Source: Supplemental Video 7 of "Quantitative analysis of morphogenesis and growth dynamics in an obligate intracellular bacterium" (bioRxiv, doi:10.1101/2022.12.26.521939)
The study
The authors develop imaging methods to measure the shape, division and growth of Rickettsia parkeri, a bacterium that grows only inside host cells, here in cultured epithelial cells.

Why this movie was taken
It belongs to a plate-reader growth assay comparing bacteria that make cytoplasmic TagBFP plus ZapA-mNeonGreen (a tagged division protein) with bacteria that make TagBFP only. This file is the TagBFP plus ZapA-mNeonGreen strain in A549 human lung epithelial cells, infected for 24 h before imaging. Single panel, phase contrast only: no fluorescent marker is shown; bacterial BFP is in a companion movie. 20x objective, 33 °C, 5% CO2; the paper states images every 3 h for about 55 h. The printed clock runs from 0:00:00 to 54:00:18 (read as h:min:s of imaging). The file has more frames than time points, so frames may be repeated or blended. Scale bar 100 µm.

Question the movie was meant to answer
What do the infected host cells look like over the imaging period, alongside the measurement of growth of this bacterial strain?

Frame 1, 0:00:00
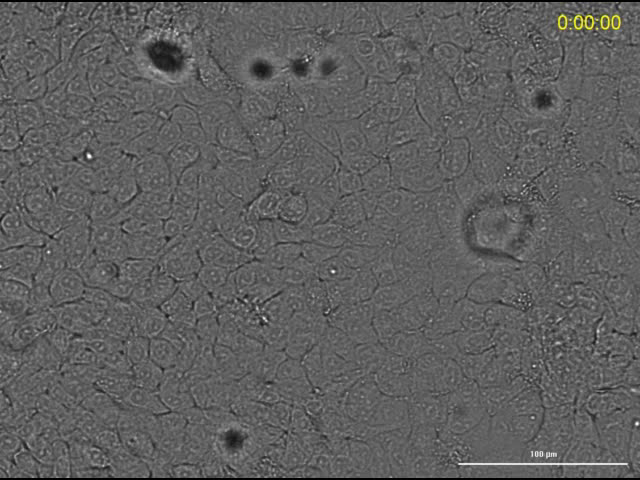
The host is a confluent sheet of A549 lung epithelial cells, and living in its cytoplasm is *Rickettsia parkeri*, a bacterium that can grow only there. From other work, the bacterium induces its own uptake, escapes the vacuole within minutes, draws nutrients and metabolites from the host cytosol, divides by binary fission roughly every several hours, and uses actin-based motility to push into neighbours through cell-cell contacts. Spread therefore depends on an intact sheet, and growth on host cells that stay alive. This strain carries tagged ZapA, which associates with the FtsZ division ring, so the assay asks whether the tag slows growth; this phase-contrast view reports only on the host.

After 24 h of infection, the monolayer still looks largely healthy. Flattened, polygonal cells about 20 µm across meet at continuous borders, and many show a clear nucleus with nucleoli. A handful of dark, blurred bodies lie outside the focal plane, probably rounded cells, dead or mitotic, on top of the sheet. Clusters of refractile granules mark some cells, perhaps vesicles, lipid stores or early damage. One ring about 40 µm wide could be a raised, swollen cell or a fluid-filled blister under the sheet. Single bacteria cannot be identified here, so infection load is unknown.

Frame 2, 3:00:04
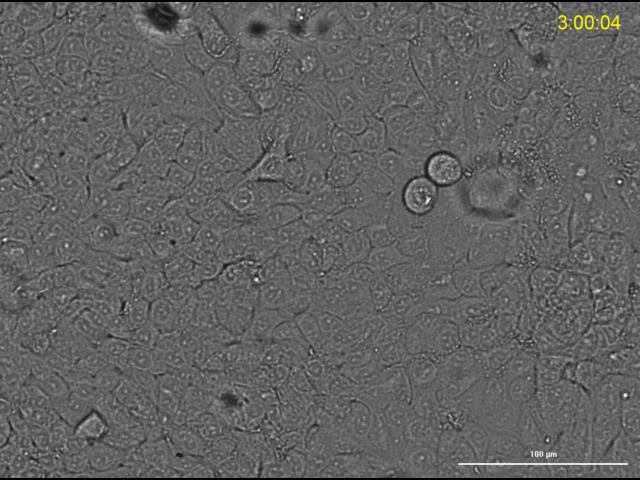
The monolayer stays intact at about 27 h of infection, while individual host cells change shape within it. In the middle of the sheet, two raised, rounded neighbours have changed: at their site one cell is now angular with concave edges, stretched between its neighbours, and the other has flattened. This could be re-spreading after division or ordinary shape change in a moving cell; division itself was not seen. Another angular, bright cell has appeared in the lower part of the sheet, perhaps contracting against its neighbours.

Two sharply outlined spheres, each about 20 µm across, now sit beside the ring. Each is as wide as a whole mitotic cell, so a recently divided pair is unlikely; two rounded cells or detached cells that settled there fit better. Granular contents, with a bright inclusion in one, make damage possible but do not prove infection is the cause.

The dark bodies keep their places relative to the sheet. Because mitotic rounding usually lasts about an hour, they are more likely dead cells or debris than dividing cells, as I had allowed. The ring persists too, narrowing from about 42 to 35 µm, so it is no brief rounding event. Nearly all hosts still appear able to support bacterial growth.

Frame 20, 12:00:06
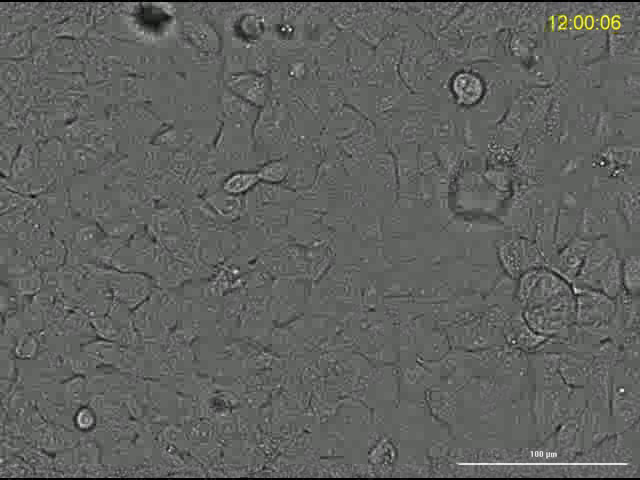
The host sheet remains continuous through about 36 h of infection, while a few cells change shape or leave view. Both spheres beside the ring were gone by 6 h and left no gap, so they either re-spread or floated off. A similar granular sphere now lies elsewhere on the sheet, dividing or detaching.

The bright angular cell low in the sheet has rounded and shrunk from about 19 to 13 µm, and has stayed compact since 9 h. That slow contraction suggests dying or extrusion rather than mitosis, though infection is not shown to be the cause.

The concave-edged cell in mid-sheet is now one of two tapered bodies meeting at a narrow neck. Still raised after nine hours, it is probably a motile or contracting cell, too slow for simple re-spreading after division.

The ring persists, favouring a lasting blister. A rounded outline 30–40 µm across has become distinct among its neighbours since 9 h, perhaps an enlarged cell or a small cluster. Coarse blurred patches crossed the sheet at 6 and 9 h and left each place within three hours, as drifting clumps would. Image compression hides nuclei here, so their fading is not host damage.

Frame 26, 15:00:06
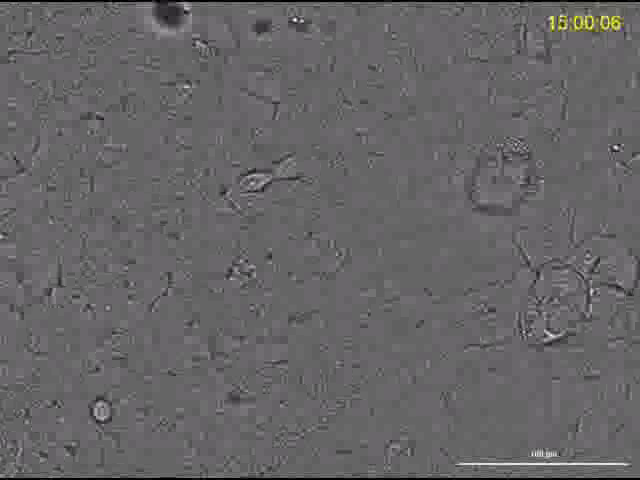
The host layer still shows no open gap at about 39 h of infection, and its turnover remains limited to single cells. The granular sphere seen at 12 h has gone within three hours, fast enough for a mitotic cell to divide and re-spread; but no daughter pair is identifiable, so a detached cell floating away remains equally possible.

The small, compact cell low in the sheet has neither re-spread nor left. Holding its size for at least six hours argues further against mitosis and suggests a dying or extruded cell still attached to its neighbours.

In mid-sheet, both tapered cells remain, still meeting at a neck; the partner's pale body lies between two dark borders and is only partly rendered, so no flattening can be claimed.

The blister-like ring persists at similar width. The large rounded outline gains a refractile band along one edge, perhaps a cell border thickening or folding. Heavier image compression erases many cell borders, so their loss does not indicate damage.

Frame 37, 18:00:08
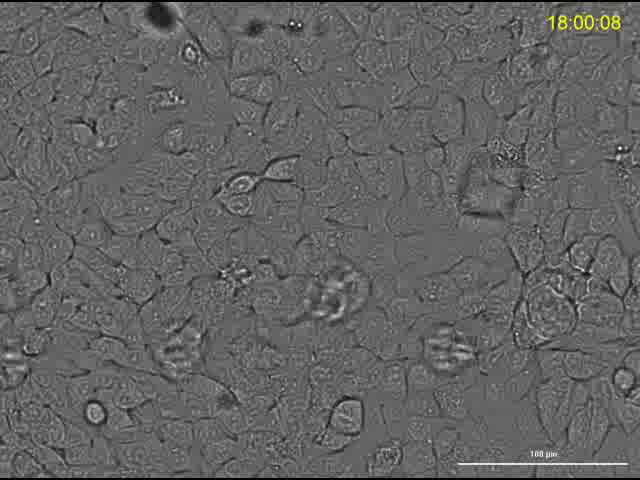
The host sheet is still continuous at about 42 h of infection. With detail restored, polygonal cells with nuclei and nucleoli again fill most of the field, supporting the view that the missing borders at 15 h were image compression. Most hosts therefore still look able to house growing bacteria, though bacterial load remains unseen.

Local disturbance has increased. Four coarse, blurred patches about 25–35 µm across have appeared over the lower half of the sheet within three hours. Their simultaneous arrival, like the brief patches at 6 and 9 h, suggests detached clumps drifting in, but raised or blebbing cells are possible. A raised angular cell has appeared low in the sheet, and a small sphere near the sheet's edge, either mitotic or detaching.

The compact cell still has not re-spread, which fits dying or extrusion. In mid-sheet, the tapered pair still meets at a neck, and the third raised cell beside it has been there from the start, so this is a stable little group. The ring keeps its width of about 35 µm, but its lower and side borders have straightened, as if the raised cell or blister were becoming polygonal.

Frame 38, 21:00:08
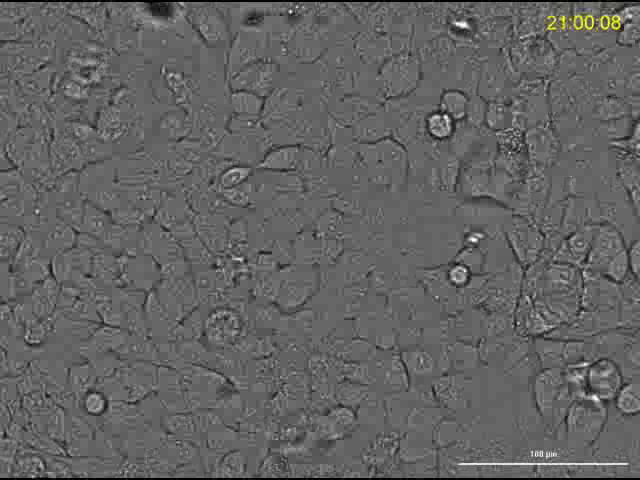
The host sheet still has no open gap at about 45 h of infection, but more single cells are rounding up. In three hours, a granular sphere about 16 µm wide has appeared against a smoother one, and near the sheet's edge two rounded bodies now sit where one small sphere was. Either pair could be new daughters or unrelated detaching cells. A separate bright sphere only about 12 µm wide has borders or thin processes converging on it, which suggests a shrinking cell being extruded or retracting. None of this shows that infection is the cause.

The four coarse patches have left their places, where the sheet is intact, and blurred patches now lie at other sites. Drifting clumps therefore look likelier than blebbing hosts. The blister-like ring has lost its circular outline, and angular borders now frame that site, perhaps because the blister collapsed. The tapered mid-sheet cells look less raised, while the compact low cell persists unchanged, now beyond any normal mitosis.

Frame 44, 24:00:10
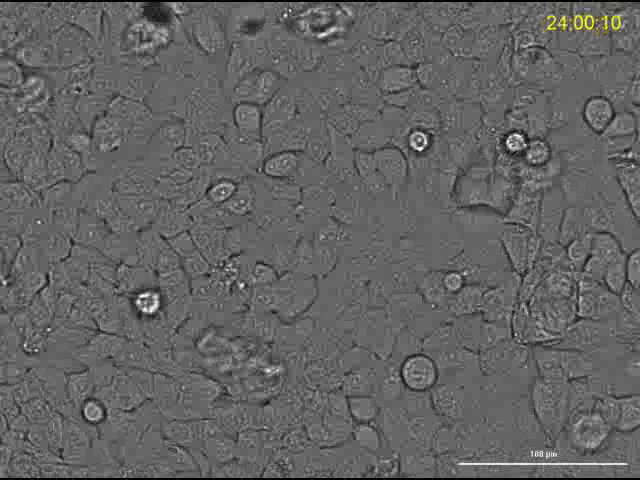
The host sheet is still continuous at about 48 h of infection, but more single cells are rounding within it. A smooth sphere about 20 µm wide has appeared low in the sheet within three hours. Its size, clean outline and faint central band suggest a mitotic host, though no chromosomes can be resolved. A smaller, highly refractile granular sphere looks more like a dying or detaching cell. Infection may contribute, but nothing here shows it.

The earlier granular and smooth pair is gone from its place. A compact bright sphere lies nearby, and a similar pair sits about 45 µm away, so loosely attached cells may have drifted; they cannot be traced. The shrunken cell lost the processes converging on it but stayed, consistent with completed retraction. The low compact cell also persists. The two mid-sheet tapered cells no longer meet at a neck and are now separate ovals, so their contact was not permanent. The former ring is now a pale, angular patch with a concave lower border, closer to a flat cell than a blister.

Coarse blurred patches have moved to new sites again, favouring drifting clumps.

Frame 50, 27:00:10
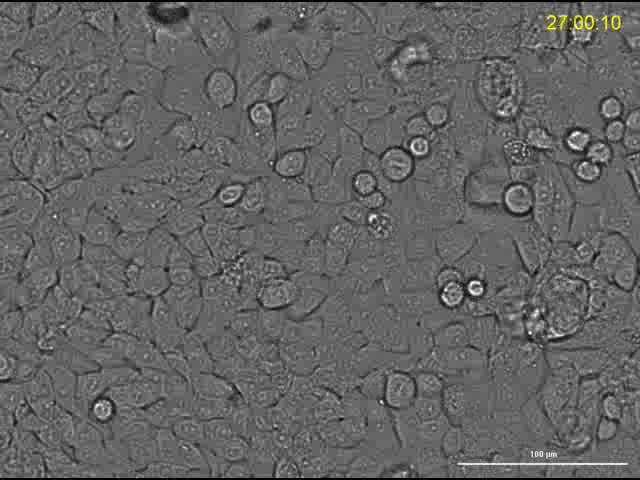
The host sheet is still continuous at about 51 h of infection, but rounding has risen sharply: over three hours the number of rounded cells roughly doubles to about twenty, mostly in one half of the field. Many are only 12–15 µm wide and sit in touching groups, which suggests dying or loosely attached cells more than mitosis. Local bacterial spread could produce such clustering, but so could drifting cells, and bacteria remain unseen. A large granular, vacuole-filled body nearby is probably a swollen, damaged cell or a clump.

Some rounding may still be division. Two spheres of 18–19 µm are mitotic-sized, one with a faint band across its middle like an aligned chromosome plate, and the banded sphere from 24 h has been replaced by flatter, adjoining cells, consistent with daughters re-spreading, though division was not seen.

The refractile granular sphere left no gap, so it probably detached. The low compact cell and mid-sheet ovals persist, and most of the sheet remains flat, so host loss is still limited.

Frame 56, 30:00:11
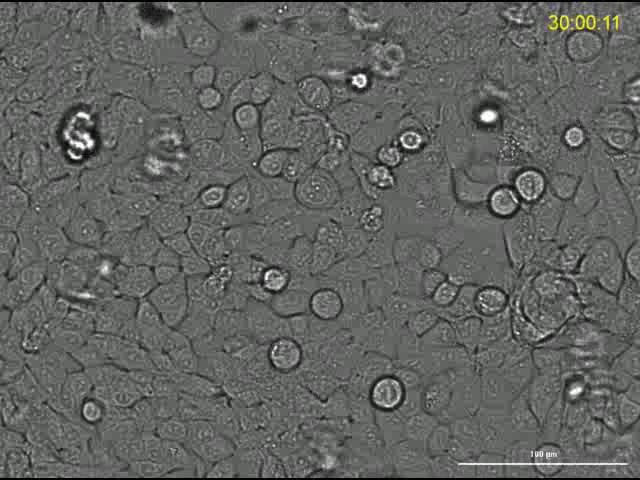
The host sheet still shows no open gap at about 54 h of infection, and some of its loose surface cells have turned over quickly. The cluster of small spheres on one flank has cleared, with intact borders where it sat. This makes loosely attached or dying cells likelier there than a local patch of infection damage, which I had allowed. The smaller mid-sheet group has stayed in place, and its banded 18–19 µm sphere has given way to two touching, granular bodies about 12–13 µm wide. Equal daughters should be near 15 µm, so shrinkage is as likely as division. The swollen, vacuole-filled body is gone too. A very refractile clump now lies on the far side of the sheet, but they cannot be linked.

Larger rounding has increased: about six spheres are 18–19 µm wide, against two before. One was a blocky, raised cell in place at 27 h and is now a full sphere with a central band, which fits mitosis. Another sphere has gained a touching partner, but both are as wide as the original; daughters should be smaller, so a second cell probably rounded up or drifted in.

The low compact cell persists. Most hosts stay flat, and bacterial load remains unseen.

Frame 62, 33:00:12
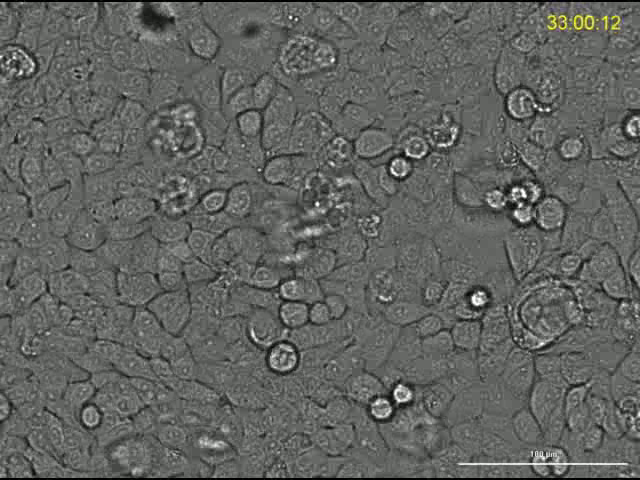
Loose or dying cells are becoming more prominent at about 57 h of infection, though the host sheet still has no clear open gap. At or near the sites of three 18–19 µm sphere groups, smaller, brighter bodies have replaced large rounded cells within three hours. At the touching pair, a cluster of roughly 10–12 µm bodies now abuts one smoother sphere, which suggests that a cell shrank and broke up, as in apoptosis. The banded sphere's site holds two unequal bodies, about 13 and 11 µm. Equal division of a 19 µm cell should give daughters near 15 µm, so my mitotic reading is weaker, though drifting cells could also explain the change.

Several granular, vacuole-filled bodies about 30 µm wide now lie over the sheet, probably dead-cell clumps or swollen hosts. The compact low cell and mid-sheet ovals persist. Infection could contribute to this death, but the movie cannot separate it from crowding or ageing culture. Most flat hosts remain.

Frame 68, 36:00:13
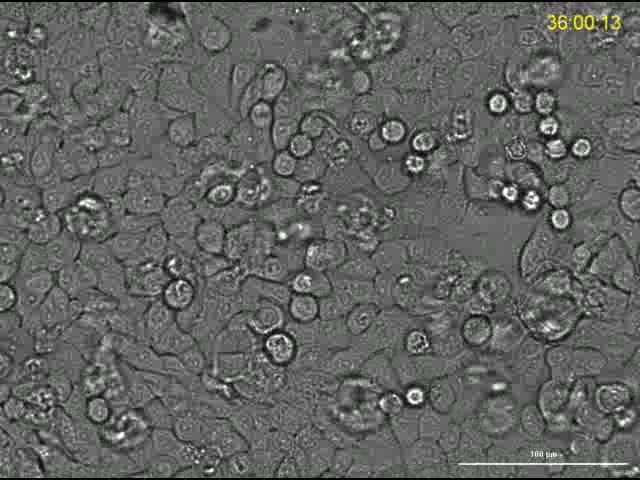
Rounding and shrinkage accelerate at about 60 h of infection: compact round cells rise from roughly fifteen to twenty-five in three hours. Along one mid-sheet file, polygonal cells have become ovals and spheres, as if losing adhesion to substrate and neighbours. Elsewhere, a chain of refractile spheres mostly 10–12 µm wide occupies the area where two larger rounded cells sat. The smooth sphere beside the broken-up cluster is replaced by two bodies near 11 µm, smaller than equal daughters of a 17–18 µm cell should be. Both changes favour dying over dividing cells, though drift is possible.

Another sphere has stayed about 18 µm wide since 30 h. Six hours rounded is far too long for ordinary mitosis, so it is arrested, detaching or dying. Between the cluster and the large rounded outline, a smooth area about 40 µm wide is flanked by sharp cell edges, possibly the first gap. It was already smooth at 33 h, although image compression can erase borders too. Host loss would shrink the bacterial niche, but its cause remains unresolved.

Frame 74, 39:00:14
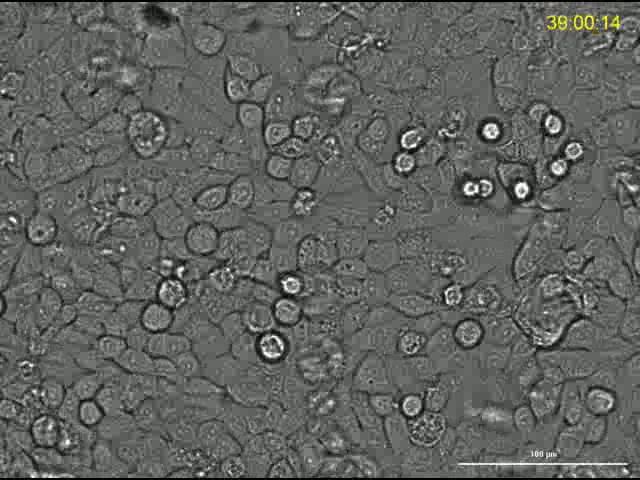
Rounding has levelled off rather than accelerated further at about 63 h of infection: roughly twenty to twenty-five compact round cells remain, and some have partly recovered. Along the mid-sheet file, several ovals and spheres are now angular, blocky cells pressed against neighbours. Their loss of adhesion, if that is what it was, therefore looks partly reversible, and my dying-cell reading was too strong for this group. The low compact cell, too, is now angular and fitted between neighbouring cells. Thirty hours of staying intact and attached makes it a small surviving host rather than one being extruded.

The refractile chain and its neighbouring pair have thinned to nine spheres, still near 10 µm and rearranged, consistent with loosely attached dead or dying cells. One now overlies an angular, flat cell. By contrast, the bright cell above a large mid-sheet sphere has become a highly refractile body about 12 µm wide, suggesting shrinkage.

The smooth area persists beside the same curved cell edge, strengthening the gap reading; neighbours have not closed it, though very flat cells could be hidden by image compression. Coarse granular bodies have again changed sites, favouring drifting clumps. Most of the sheet survives as potential bacterial niche.

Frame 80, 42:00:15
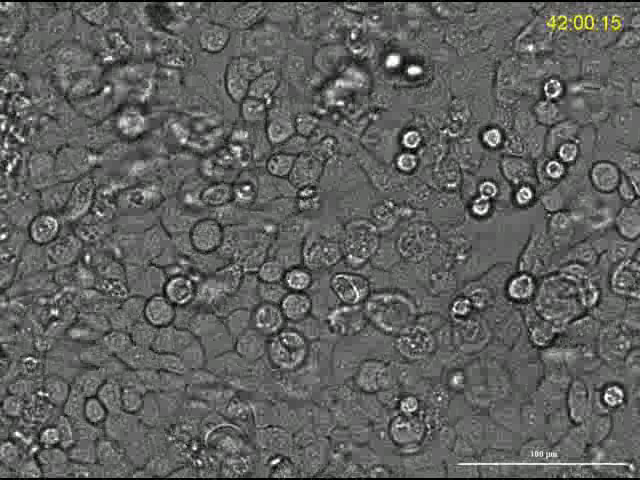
Damage among the hosts becomes more swollen and vacuolated at about 66 h of infection, the largest single step so far: coarse, granular texture spreads from under half to about two-thirds of the field in three hours, part of it drifting debris. In mid-sheet, several granular or vacuole-filled bodies 20-30 µm wide now sit where mostly flat cells lay three hours ago. They could be swollen, dying hosts or settled clumps. Nearby, the long-rounded sphere, by 39 h brighter and about 16 µm wide, has given way to a paler one of roughly 23 µm with internal partitions. Swelling with loss of refractility would fit membrane failure after shrinkage, but a different cell could have replaced it.

The refractile spheres mostly stay put: I count nine at both times. One touching pair has pivoted by roughly a right angle, as expected of loosely held dead or dying cells.

Beside the smooth area, the curved cell has narrowed and a 15 µm sphere has appeared near its lower end, perhaps retraction. The smooth area remains open, supporting a gap. Coarse blurred material now covers more of the sheet, probably floating debris, while many angular mid-sheet cells remain attached.

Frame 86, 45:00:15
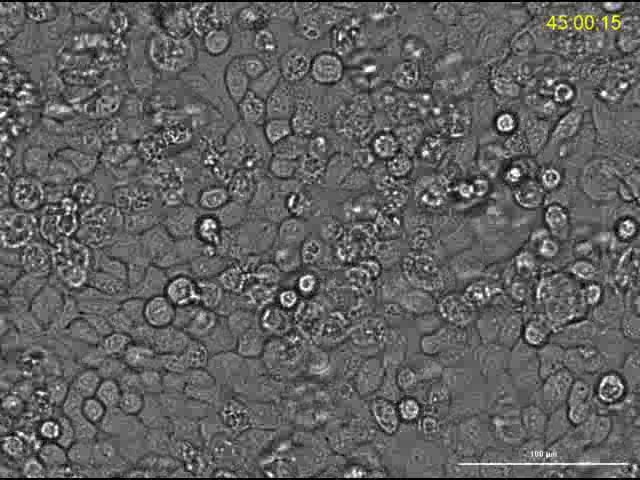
Granular, vacuole-filled bodies now dominate the visible damage at about 69 h of infection, although the total area of rough, disturbed texture has hardly changed in three hours. What has changed is its kind: much of the blurred floating material has gone, and sharply seen granular bodies lie over or within the layer. Many are 15–25 µm wide, and one side of the field has gained a touching group. They are probably dead or dying hosts whose membranes are failing, together with clumps that have settled, so the apparent spread is only partly new death.

Most of the nine refractile spheres no longer hold their former positions; about six remain in that area, again as expected of loosely attached cells. A smooth 18 µm sphere in mid-sheet has given way to a bright, roughly 12 µm body with small fragments beside it, suggesting shrinkage and breakup. The partitioned sphere has become a granular patch, perhaps by rupture.

Blurred material now overlies the supposed gap and hides its curved edge, so closure cannot be judged. The low compact cell and many flat or angular hosts persist, leaving potential bacterial niche; infection's role in the deaths remains unresolved.

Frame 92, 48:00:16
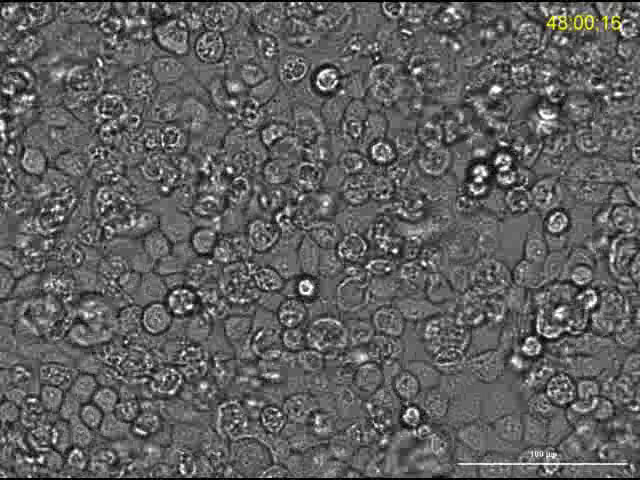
At about 72 h of infection, the host sheet is breaking down into rounded, granular cells. Bodies 15-20 µm wide now fill areas that held flat polygons three hours ago, including the flank where a tapered flat cell lay. Coherent borders survive only in patches, such as a polygonal group low in the sheet. Loss of adhesion and failing membranes probably act together, although settled debris adds to the crowding.

The large rounded outline, about 35 µm wide, has become a crumpled, highly refractile mass, as if a swollen cell or clump collapsed. A smooth 18 µm sphere has given way to a brighter, smaller one, which again suggests shrinkage. The loose refractile spheres have regrouped into two touching pairs, as weakly attached bodies would.

The supposed gap is clearer along one side, while pale granular bodies occupy the rest. A second smooth area has opened low in the sheet, possibly another gap. Fewer intact hosts and contacts should limit bacterial growth and spread, but infection's share in this death remains unresolved.

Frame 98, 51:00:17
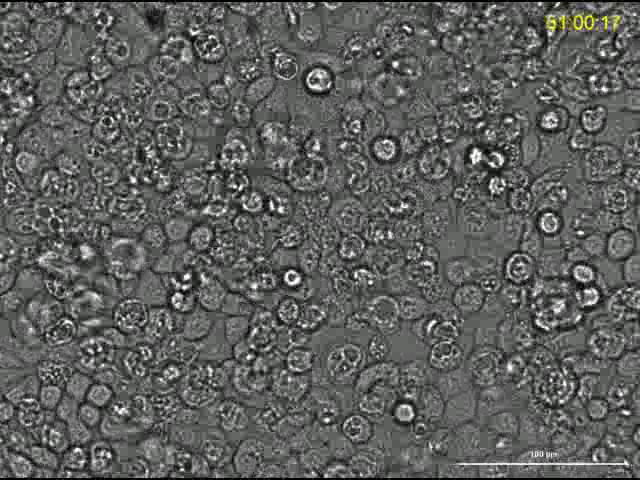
At about 75 h of infection, the host sheet persists mainly as separate round, granular cells, and damage changes cell by cell without covering more of the field. Beside the supposed gap, one of the two flat cells that lined it has given way to a sharply outlined sphere about 17 µm wide, probably a host that let go of substrate and neighbours; the other remains as a narrow pale cell. The pale bodies partly filling the space have mostly gone, further supporting a gap.

Elsewhere, a bright sphere about 17 µm wide has been replaced by a cluster of small refractile fragments, consistent with apoptotic breakup. The crumpled mass is less refractile, perhaps from membrane failure, and the loose spheres have dropped from two touching pairs to one pair and a granular neighbour.

The low polygonal group survives, but rounder and looser; the compact cell is still part of it. Faint cell outlines now cross the second smooth area, so calling it a gap was probably premature. Lost contacts should hinder bacterial spread, but whether infection drives this death remains unresolved.

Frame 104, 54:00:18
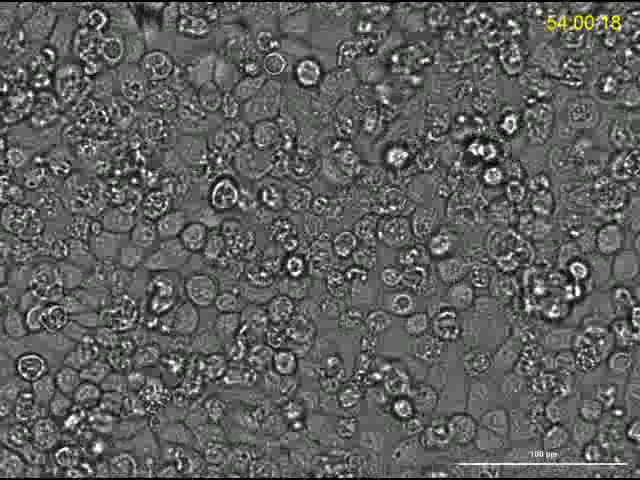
At about 78 h of infection, single hosts continue to fall apart into loose, granular bodies, but the disturbed area has stayed about level since 48 h. The 17 µm sphere beside the supposed gap has given way to a paler, granular body roughly 25 µm wide, as expected if a rounded cell swells once its membrane fails, although another cell could have replaced it. The crumpled mass has broken into coarser patches, and a refractile sphere above it has gone, probably detached.

Pale, round bodies now occupy part of the supposed gap. They look settled rather than spread, so this is not convincing wound closure.

Some hosts remain attached: where blurred clumps have cleared, flat cells with shared borders are visible, so overlying debris makes the sheet look more broken than it is. Clear cell outlines also cross the second smooth area, further weakening that gap reading. Bright fragments now lie over the site of the low compact cell, which can no longer be made out; it has broken up or is hidden, while several of its small polygonal neighbours are still there.

The bacterial niche has deteriorated but not vanished; bacterial growth and infection's share of the death cannot be read here.

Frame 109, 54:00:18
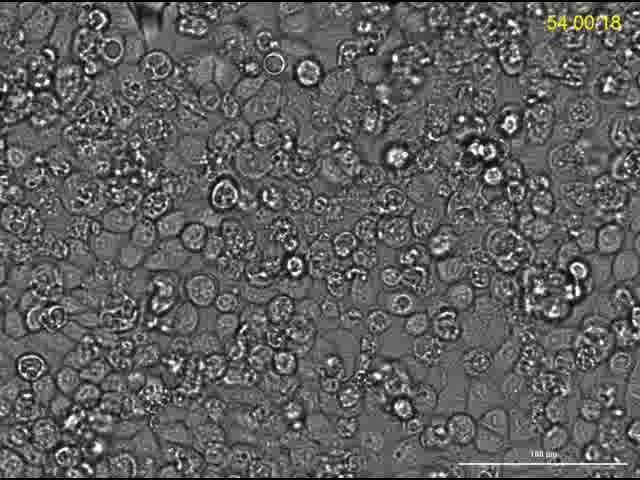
The host cells show no biological change here: the clock is still 54:00:18, about 78 h of infection, and the refractile bodies, the crumpled mass and the rounded cells all hold their places. Sharper rendering of the same time point separates the survivors from the dead more clearly. Smooth, flat cells still share borders in small groups among the granular, probably dying bodies. Faint outlines also cross several areas that looked featureless, so smoothness alone was weak evidence of bare substrate, and my gap readings should stay tentative.

Across the movie, a largely flat epithelial sheet loses adhesion cell by cell, then becomes crowded with granular, swollen or fragmented bodies. This fits hosts failing late in infection, which would shrink the niche *R. parkeri* needs to grow and spread. The TagBFP-only strain's phase-contrast recording also ends crowded with rounded and granular cells, so the damage does not require the ZapA tag. Without an uninfected comparison, crowding and culture ageing remain possible contributors, and this view alone cannot judge the tag's effect on growth.

